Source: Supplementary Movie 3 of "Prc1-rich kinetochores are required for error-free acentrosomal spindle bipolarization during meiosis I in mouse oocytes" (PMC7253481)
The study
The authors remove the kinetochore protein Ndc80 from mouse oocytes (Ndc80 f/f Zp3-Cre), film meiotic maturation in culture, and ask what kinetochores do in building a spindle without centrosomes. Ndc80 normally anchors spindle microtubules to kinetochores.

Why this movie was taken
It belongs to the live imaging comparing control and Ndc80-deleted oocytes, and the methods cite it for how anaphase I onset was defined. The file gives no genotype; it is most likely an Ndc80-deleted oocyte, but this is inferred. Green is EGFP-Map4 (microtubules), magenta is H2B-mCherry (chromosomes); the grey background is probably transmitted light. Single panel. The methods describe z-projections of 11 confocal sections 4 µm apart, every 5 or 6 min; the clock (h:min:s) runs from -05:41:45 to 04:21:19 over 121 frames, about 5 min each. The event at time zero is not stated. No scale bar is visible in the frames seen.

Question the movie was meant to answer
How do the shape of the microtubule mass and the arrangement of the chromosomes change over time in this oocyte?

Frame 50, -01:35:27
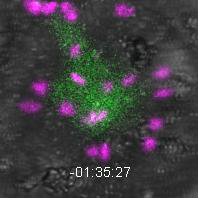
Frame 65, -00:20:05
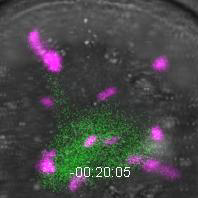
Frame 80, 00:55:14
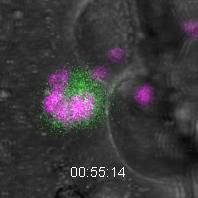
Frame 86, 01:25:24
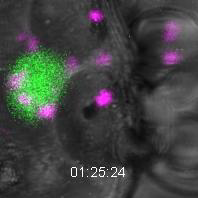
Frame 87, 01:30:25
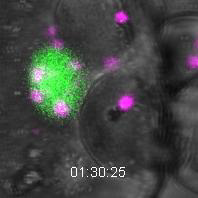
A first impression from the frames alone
The same Ndc80-deleted oocyte fails to become bipolar before time zero but builds a lasting spindle afterwards. Seen: for over five hours the first EGFP-Map4 mass is a ball or a ball with one arm. The second array starts as a ball (01:10 to 02:15), becomes a lasting oval by 02:40 and is about twice as long as wide with tapered ends by 03:41 to 04:01. Known: Ndc80 brings PRC1 to kinetochores and supports meiosis I bipolarisation. Inference: the need for kinetochore Ndc80 may depend on stage. The second array is also denser, and fewer chromosomes are near it because some lie over side compartments, so a changed ratio of microtubules or crosslinkers to chromatin could be the cause rather than meiosis II itself. Each phase begins from a ball, so the contrast is within one cell.

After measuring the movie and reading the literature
Spindle fails first, forms second, without Ndc80
A mouse egg cell without the kinetochore protein Ndc80 fails to build a lasting two-ended spindle in its first meiotic division but builds one in the second; seen here in one cell, this is already a headline result of the source paper.

Two tests the causal claim needs cannot be run on this movie: changing chromatin alone, and holding an Ndc80-deleted oocyte in metaphase I. What follows is a seen shape change in one oocyte, with its cause taken from the paper.

A mouse oocyte divides twice without centrosomes, so its spindle must become two-ended by self-organisation. The first reader saw one Ndc80-deleted oocyte fail before time zero and succeed after, and inferred that the need for Ndc80 depends on stage.

The observation holds. Aspect ratio is 1.29 in late meiosis I and 2.57 at the end, at any of three thresholds, and stays above 1.6 for the last 25 frames against at most 2 frames in meiosis I. One measurement cuts the other way: the paper's meiosis I cut-off is only 1.2, and this mass passes it in 65% of meiosis I frames. It fails because it is irregular, with several arms. With a regularity test added, Movie 1 gives runs of 0-1 frame in meiosis I and 46 in meiosis II, while the control manages 22-24 in meiosis I. Movie 1 is the same cell, so independent repeats of the whole sequence number zero; Movies 8 and 5 each support one half.

The reader asked whether fewer chromosomes near the second array explain its success. In this cell chromatin on the spindle rises, and meiosis I chromosomes in fused cells become bipolar in 10 of 10 cases. Early anaphase is a better rival: securin falls from about 2 h in deleted oocytes. But controls are bipolar by about 3.4 h, and added Prc1 rescues most deleted oocytes by 5.5 h.

All this is in the source paper. Its first figure is titled 'Ndc80 is essential for spindle bipolarization in MI but not in MII'; it counts 0 of 58 stable spindles in meiosis I and 38 of 56 in meiosis II and plots shape over time. So meiosis II success is frequent, not universal. The mechanism offered is scarce Prc1 held at kinetochores in meiosis I and more abundant in meiosis II. Prc1's share is less certain: the fusion test with Prc1 RNAi gave 2/3 against 0/3 and no conclusion, and Nsl1-tethered Prc1 did not rescue.

The nearest other papers, on MPS1 and on DNA beads, agree. Nothing in the finding is left as new. A side effect of chromatin clustering at anaphase is possible but unlikely.

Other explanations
1. Less chromatin near the array in meiosis II. Probability 0.04. For: some chromosomes lie apart. Against: on-spindle chromatin rises in this one oocyte; meiosis I chromosomes bipolarise in shared meiosis II cytoplasm, 10/10; deleted eggs at metaphase II hold on average more, not fewer, kinetochores than controls (Supplementary Fig. 2e), though part are lost off the spindle. Missing test: varying chromatin alone.
2. Higher crosslinker or microtubule ratio: this is largely the paper's own mechanism, not a rival to stage dependence.
3. Early anaphase or an altered cell-cycle state spoils meiosis I. Probability 0.1. For: securin starts to fall at about 2 h in deleted oocytes, against about 6-7 h in controls (Supplementary Fig. 2c); anaphase at about 5-6 h against 7-9 h. Against: controls are stably bipolar at 3.4 +/- 1.3 h, mostly inside the mutant's window; added Prc1 rescues most deleted oocytes by 5.5 h. Missing test: bipolarity of Ndc80-deleted oocytes held in metaphase I; I found none in the passages read.
4. Focus, drift, threshold or EGFP-Map4 level. Probability 0.01. Against: three thresholds, a second rendering and 3D surfaces agree.

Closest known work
PMC7253481 (source, opened): same finding, apparently the same oocyte, with counts and a mechanism. Nothing is left as new.
PMC12214816 (opened in passages): mouse oocytes; MPS1 inhibition blocks meiosis I far more than meiosis II in NDC80-9D oocytes and it cites kinetochore-independent assembly in meiosis II. Same stage difference, different perturbation.
PMC2664963 (opened in passages): DNA beads without kinetochores form bipolar spindles in mouse meiosis II eggs; no meiosis I comparison in the passages read.
PMC2556383 (opened in passages): TPX2 rises from meiosis I to II; RanGTP changes impair meiosis II but not a functional meiosis I spindle. Same theme, other factor.
PMC13336412 (opened in passages): Mis12-deleted oocytes form bipolar meiosis I spindles despite failed attachment, with NDC80 kept at kinetochores.
PMC4608789 (abstract opening only): Drosophila NDC80-depleted oocytes.

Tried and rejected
- Artefact of focus, drift or threshold: rejected.
- AR above 1.2 as the only test: came out against a clean contrast, since the meiosis I mass passes in 65% of frames; shape regularity or AR above 1.6 is needed.
- Solidity in the main movie: no separation, too noisy.
- Reduced chromatin load: signal goes the other way.
- Green intensity as cause: not resolved, display saturated; the control elongates in meiosis I with only a small rise (144 to 163-165).
- Main-movie chromatin fraction: failed, discarded.
- Movies 1 and 2 as repeats: rejected, same oocyte.

